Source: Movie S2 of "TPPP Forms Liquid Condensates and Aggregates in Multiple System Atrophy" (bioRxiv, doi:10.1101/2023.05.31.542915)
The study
The authors examine the physical state and behaviour of TPPP (tubulin polymerization promoting protein), a microtubule-nucleating protein of oligodendrocytes, using purified protein, cultured cells and human brain tissue from patients with Multiple System Atrophy.

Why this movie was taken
It is a photobleaching (FRAP) experiment in a living cell. Oligodendrocyte precursors immunopanned from rat pup cortex (P6–P8) were electroporated with TPPP-EGFP and imaged 12–16 hours later at 37°C on a spinning-disk confocal. Green is TPPP-EGFP, the only channel; the authors class cells in this movie as having punctate TPPP-EGFP. In the method, a small circular region in a cell process is bleached with a 405 nm laser, with images before the bleach and then every 5 s for over 1 min. The file has 48 frames; its exact timing is not stated, and the two frames seen have no clock, scale bar or mark for the bleached region, so the bleach site and frame are unsure.

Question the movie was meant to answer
How does the TPPP-EGFP signal behave over time in the cell, and what happens to it in a region that is bleached?

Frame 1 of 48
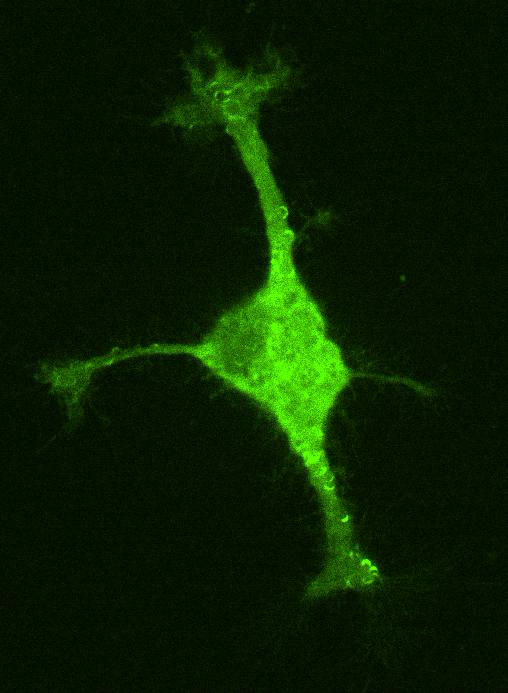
This oligodendrocyte precursor holds TPPP-EGFP in two visible pools: a diffuse one filling the soma and processes, and a smaller concentrated one in bright spots, crescents and rings. In other work, TPPP binds tubulin, promotes microtubule nucleation and bundling, and sits on Golgi outposts in oligodendrocyte processes, where it can seed microtubules far from the soma. The cell has several processes, the larger ones ending in ruffled, filopodia-bearing tips like those that explore before myelination.

The diffuse pool is brightest in the thick soma, with a dimmer oval to one side that is probably the nucleus, and small dark gaps where organelles probably exclude the protein. The concentrated pool lies mostly in the processes, often along their edges and clustered at one tip. Many of these structures have hollow centres, which suggests TPPP coating vesicles or other membranes, though hollow condensates are possible and overexpression may contribute. No microtubule-like filaments stand out, so most TPPP is not visibly decorating a lattice.

Bleaching will test exchange: rapid refilling would mean mobile molecules, while lasting darkness would mean tightly held or solid-like protein. A refilled process shaft would report mainly the diffuse pool; only a bleached ring or spot tests the puncta. I see no clear bleached gap yet, so this is probably the pre-bleach state.

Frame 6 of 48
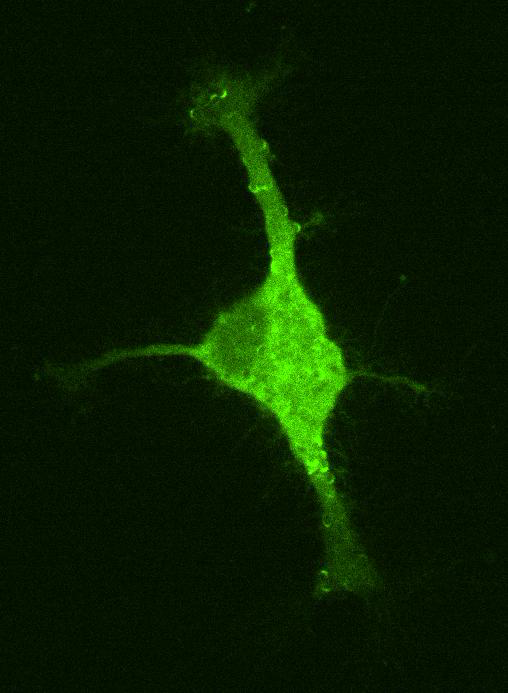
TPPP-EGFP in the outer parts of three processes is bleached in the last step, which starts the exchange test. The upper and lower tips drop at once to about half their signal and the left tip to about a quarter, while the soma keeps about 96% and the right-hand process and the shafts near the soma hardly change. The loss is sudden, patterned and graded towards each shaft, and crescents there stay sharp, so bleaching of several sites fits far better than a focus shift or tip withdrawal.

Before this, the concentrated pool is highly dynamic. Crescents and rings gather at the ruffled upper tip, appear along that shaft and become sparse again, and one now sits at the base of the side branch. Most cannot be followed, so movement and assembly/disassembly both remain possible. Curved, partial rings fit TPPP on mobile vesicles or membrane cups, perhaps linked to ruffling, better than a fixed aggregate.

The lower tip's ring cluster lasts up to the bleach and then goes dark, so its loss is photobleaching and not disassembly. A few crescents at the edges of the upper and lower tips stay bright; they probably escaped the laser or arrived just afterwards.

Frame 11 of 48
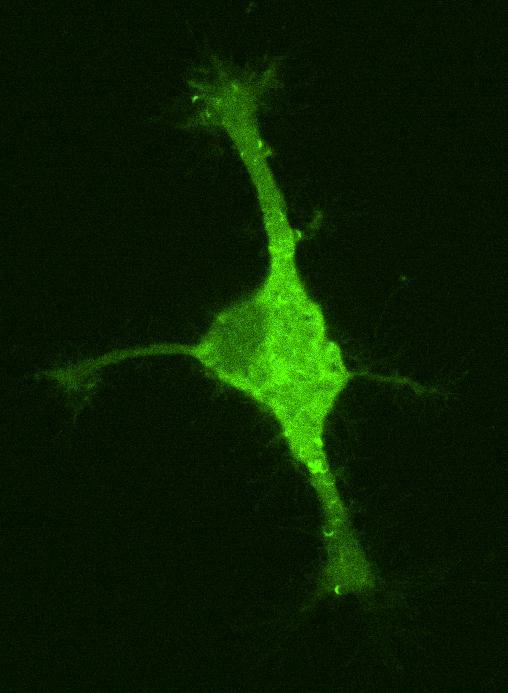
TPPP-EGFP refills the three bleached tips, so most of this protein is mobile. The upper and lower tips climb from about half of their earlier signal to roughly three quarters and the left tip from a quarter to about six tenths, while the soma, a probable source, stays nearly steady. In the left process the stretch nearest the shaft regains most of its signal while the far tip lags, as expected if unbleached molecules spread outward along the process. Fine filopodia become visible again as the protein enters them.

The concentrated pool lags behind: the spots and arcs of the upper and lower tips together still carry less than half their earlier signal. At the lower tip, the surviving edge pair fades and one bright crescent then forms within the bleached zone, so bright structures can reappear there, but none of the bleached rings can be followed as it refills.

In unbleached regions the puncta differ in persistence. A crescent or small ring at the base of the side branch stays there throughout, changing brightness and shape. The band across the upper shaft fades early, and shaft crescents appear and then weaken. TPPP probably coats curved membranes, some held at the branch base and others moving, turning or remodelling.

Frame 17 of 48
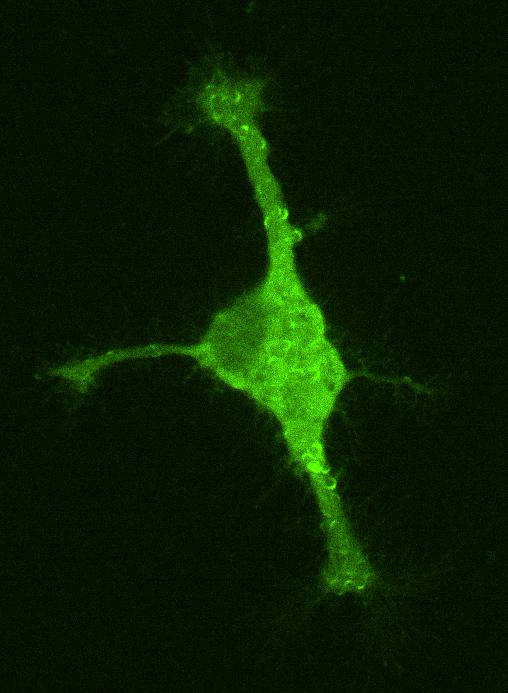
TPPP-EGFP continues to return to the bleached tips, more slowly now, and begins to build new rings and crescents there. The left tip reaches about three quarters of its pre-bleach signal, the upper tip nearly eight tenths and the lower about nine tenths, while the soma itself slips to just under nine tenths. Much of the signal in the lower tip has therefore exchanged; a fully solid pool would have stayed dark.

Rings and crescents now appear in nearly every compartment. The branch-base ring dims briefly, then brightens and persists, and hollow profiles accumulate beside one another where the lower process leaves the soma. The thin processes take part too: a spot appears briefly on the right-hand process, then others along the left one and at its tip. Curved profiles also stand out in the soma by the end.

At the lower tip, the bright crescent breaks up or is replaced by a row of small ones, while the upper tip's projections partly draw in around new arcs. These lie in bleached territory, so they must hold TPPP that escaped the laser or came from outside. Recruitment of diffuse TPPP to curved membranes, perhaps endocytic or macropinocytic cups, would fit, since simple liquid droplets should look filled. Without a membrane marker this is a guess.

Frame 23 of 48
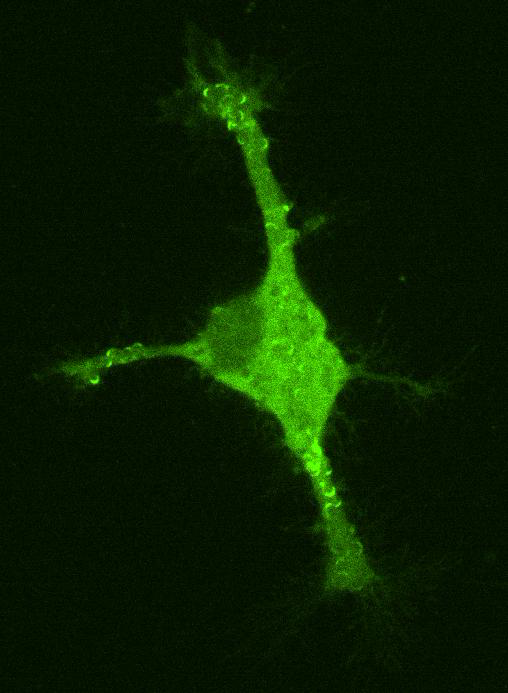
TPPP-EGFP's concentrated pool rebuilds unevenly in the bleached processes, so local assembly or recruitment probably matters as much as supply. The diffuse signal there is now close to a plateau. The left process shows the change best: a spot near its tip brightens midway into a crescent that persists, then a row of small rings and arcs builds up along the shaft, bulging at its edges, on and beside the bleached stretch. The fan at its tip narrows over the same steps. Bulging hollow profiles fit TPPP around vesicles or membrane swellings that deform a thin process, although hollow condensates remain possible.

Arcs also multiply at the upper tip and its neck, back to about their pre-bleach brightness, as the tip re-extends ruffled projections; this loosely supports a link to membrane activity. Unbleached TPPP has therefore entered this pool, either by exchanging into structures or by arriving on new ones.

The lower tip, although refilled with diffuse protein, loses its row of crescents and regains only scattered ones, so supply alone does not set where puncta form. The chain at that process's base persists and lengthens outward. The branch-base ring fades in the last steps, so its persistence was not permanent anchoring.

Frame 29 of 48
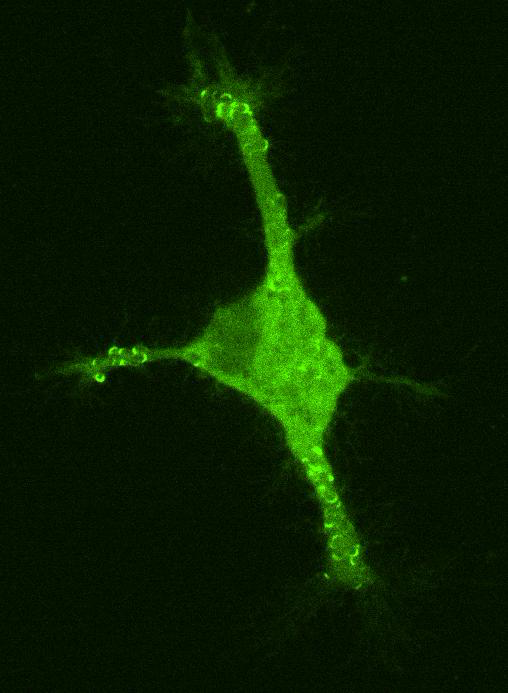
TPPP-EGFP's concentrated pool spreads along two processes and resolves into more complete rings, so curved structures there seem to persist while the TPPP on them is remodelled. On the left process, the row of arcs built up earlier stays in place and sharpens into adjoining small rings. The crescent near its tip persists until the last step, when it looks nearly closed. Either the TPPP coat extends around a vesicle-like surface, or the structure turns or shifts in focus.

In the lower process, crescents appear farther out beyond the basal chain, ending with a broad, hollow ring near the tip. Its size would suit a macropinosome or swollen vesicle, but that is a guess. Outward transport and local recruitment both remain possible. The puncta of this bleached end now carry about as much signal as before the bleach, many steps after its diffuse pool refilled, so rebuilding the concentrated pool is the slower process here.

The upper tip's arcs cluster into a bright group at its neck. The branch-base signal returns and then fades again, so TPPP leaves and reloads at that site.

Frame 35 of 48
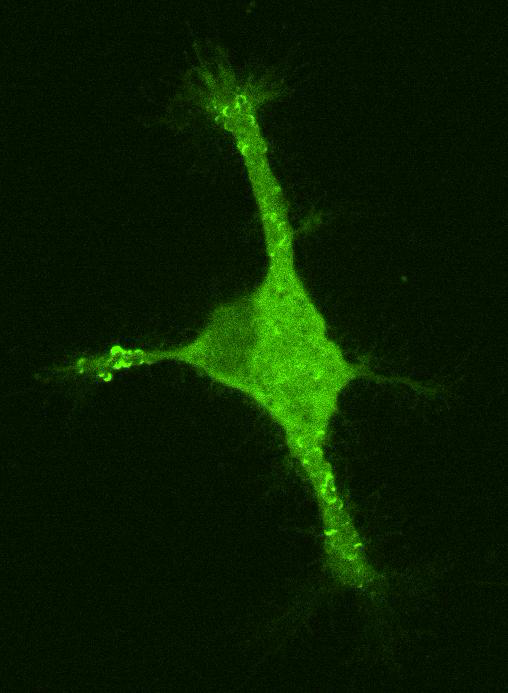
TPPP-EGFP's concentrated pool condenses further in the left process while it thins or redistributes in the two larger ones, so each process seems to remodel its puncta separately. On the left shaft, the row of separate rings stays in place but grows brighter and more crowded, merging into a cluster of thick arcs, and new spots appear toward the tip at the end. Steady position with rising signal favours local recruitment of TPPP or packing of neighbouring structures; true fusion cannot be resolved.

The near-closed ring beside this cluster fills into a compact spot for a few steps, then reopens as a crescent or partial ring in the same place, so its coat probably turns or redistributes rather than closing progressively. In the lower process, the broad ring near the tip is soon lost and the basal chain weakens, while crescents gather midway along the shaft. The upper tip fans out its projections as its arcs become smaller and spots dot the shaft.

The diffuse pool stays even, and the upper and lower tips keep the signal they regained after the bleach, so the remaining changes are mostly redistribution of puncta and not further recovery.

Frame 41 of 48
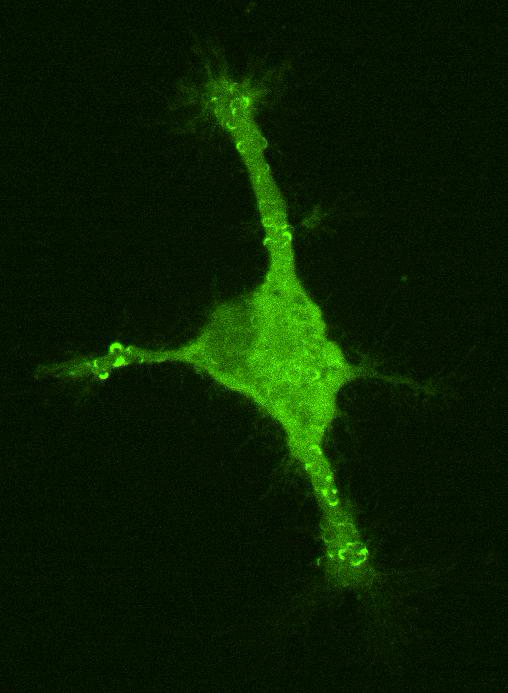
TPPP-EGFP's concentrated pool thins partly in the left process and builds up in the lower one, so these assemblies can be reversed locally. On the left shaft, the crowded cluster stays in place: the outer spots go first, then the rings nearer the soma fade, leaving a bright pair and a few crescents, including the long-lived one on the lower edge. The loss is modest, a little over a tenth of the puncta signal. It weakens my suggestion that the cluster was merging, since fused droplets would not be expected to separate again; reversible binding to persistent membranes fits better, though focus may contribute.

Near the lower tip, a small ring is followed by scattered arcs, which gather within a few steps into a rosette of adjoining hollow profiles. Arcs and partial rings also become clearer in the soma. In the upper process, shaft crescents fade, then a group appears near the branch base in one step, making that a recurrent site, perhaps one where vesicles pause or TPPP is recruited.

The diffuse pool changes little, so these shifts come on top of a largely completed recovery from the bleach.

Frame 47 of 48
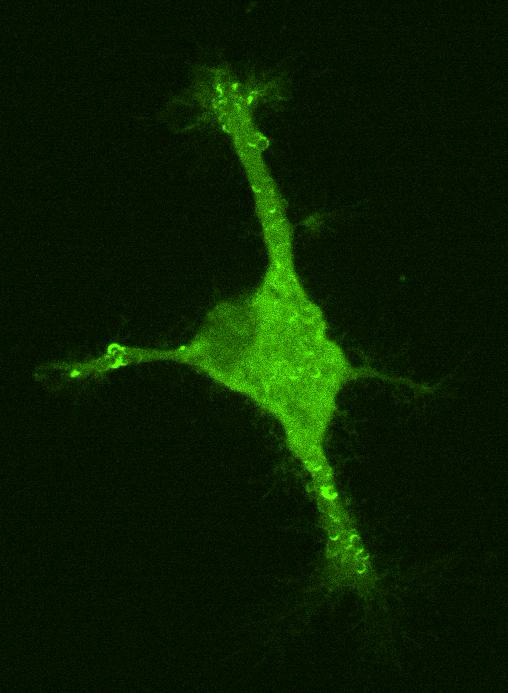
TPPP-EGFP's concentrated pool disperses at two sites while persisting or appearing at others, again with little change in the diffuse pool. The lower tip's rosette holds for a few steps, then separates into individual crescents, so its profiles were probably neighbours rather than a fused body. The branch-base group dwindles to a band and is gone soon after, as expected of a transient site.

The left process shows both extremes. Its lower-edge crescent, which I had called long-lived, is lost within a step, while the adjacent pair stays in place throughout. A small spot appears where this process meets the soma and persists, and another brightens near the tip late on. On the lower shaft, a faint edge bulge gains a bright crescent for one step, then dims. TPPP loading briefly onto an existing membrane swelling would fit, though rotation or focus could contribute.

The bleached upper and lower tips still hold their regained signal, so recovery was lasting. Puncta that appear or vanish within a step are a separate process from that exchange, and they make it hard to assign a recovery curve to any single ring.

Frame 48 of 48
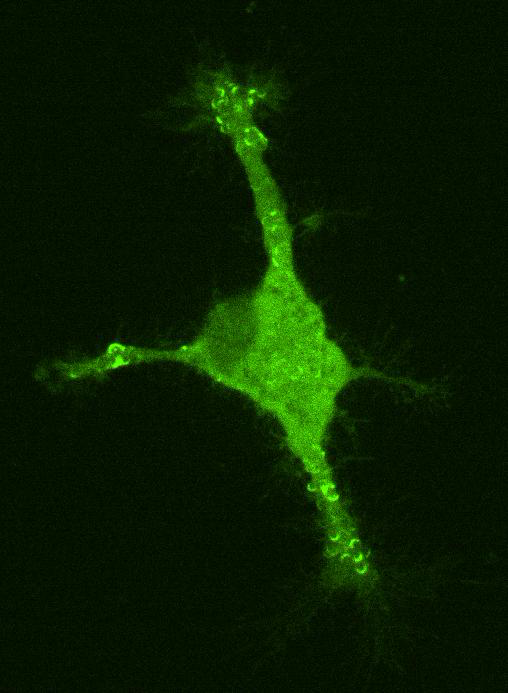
In this last step TPPP-EGFP's concentrated pool is still remodelling, with no sign of settling, while the diffuse pool stays even. At the upper neck, a small edge ring with a separate arc gives way to a wider, nearly closed hollow outline where the shaft bulges. TPPP probably lines a vesicle or membrane swelling there, but neighbouring arcs coming into one focal plane could look the same.

On the lower shaft, the faint edge bulge regains a crescent, which supports repeated loading onto a persisting structure, though rotation could also do this. The left process keeps its adjacent pair in place, while the spot near its tip fades and the one at the soma junction dims. The lower tip keeps its group of separate crescents.

Overall, TPPP returned to all three bleached tips and formed bright, reversible, often hollow assemblies there again. The upper and lower tips end at about 85% and 95% of their pre-bleach signal while the soma ends near 80%, so little protein there was immobile; the left tip ends near two thirds, partly because it changed shape. Because puncta kept appearing and vanishing, these values describe each whole tip and not a single punctum.

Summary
This oligodendrocyte precursor keeps TPPP-EGFP in a diffuse pool filling the soma and processes, and a concentrated pool of spots, crescents and rings. The movie has no clock; if most frames are 5 s apart, it lasts about 4 min. In frames 1–5 the concentrated pool rearranges between almost every pair of frames. Between frames 5 and 6 the outer parts of the upper, lower and left processes are bleached together, to about half, half and a quarter of their signal. They refill over the next 10 or so frames. Puncta return more slowly: to the upper tip by about frames 20–23 and the lower end by frame 29. Rings crowd the left shaft by frame 35 and thin slightly by frame 41, while a rosette forms near the lower tip and later separates (frames 41–47). The soma dims by about a fifth, whereas the whole-cell signal stays nearly level after the bleach, so outward movement of unbleached TPPP, mixing with bleached protein, probably explains more of this than imaging bleaching. Hollow shapes suggest reversible TPPP recruitment to curved membranes, but hollow condensates remain possible. TPPP is known elsewhere to nucleate microtubules; no filaments or nucleation are visible here.

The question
The movie answers this. A widespread diffuse pool coexists with crescents and rings that appear, shift and disappear (left process, frames 11, 29, 41 and 48; lower tip, frames 29, 41 and 48). In bleached regions the signal comes back. A focus shift does not explain the dimming, because the soma, right-hand process and inner shafts kept their signal and surviving crescents stayed sharp. Corrected for the soma, half of the recovery takes about 3–5 frames, roughly 15–25 s at 5 s per frame, in line with the authors' 21 s. The timing is approximate because frames 6 and 7 are almost identical and may be closer together. The upper and lower tips end at about 85% and 95% of their pre-bleach signal against about 80% for the soma, so most TPPP there is mobile; the left tip ends near two thirds, with its shape changed. In the cell with filamentous TPPP (Movie S3), the bleached patch stays at about a tenth. The remaining limit is that whole tips were bleached and puncta kept moving: early refilling is largely the diffuse pool, and no single bleached ring could be followed. Exchange within a punctum, and whether it is liquid, are therefore not shown directly.

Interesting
1. Many TPPP structures are hollow or crescent-shaped (frames 29, 41, 48). TPPP may coat endosomes, macropinosomes or other vesicles. I am fairly sure of the shape, but unsure of the cause; overexpression may contribute. Imaging with membrane dye, dextran uptake and Rab or Golgi markers, plus correlative electron microscopy and endogenous tagging, would test this.

2. Diffuse TPPP and puncta recover on different schedules: the lower tip has regained most of its total signal by frame 17 but few bright puncta until frames 27–29, and the left shaft builds many in between. Local signals may control TPPP recruitment once supply is restored. I am moderately confident, since focus and normal turnover could contribute. Bleaching single rings during fast volumetric imaging, with calcium or kinase reporters, would help.

3. Rings and crescents recur at the upper side-branch base and bulge at shaft edges (frames 11, 41, 48). These could be vesicle pausing or local microtubule-seeding sites. My confidence is low. Co-imaging EB3 comets and vesicles, with and without nucleation-defective TPPP, would test this.

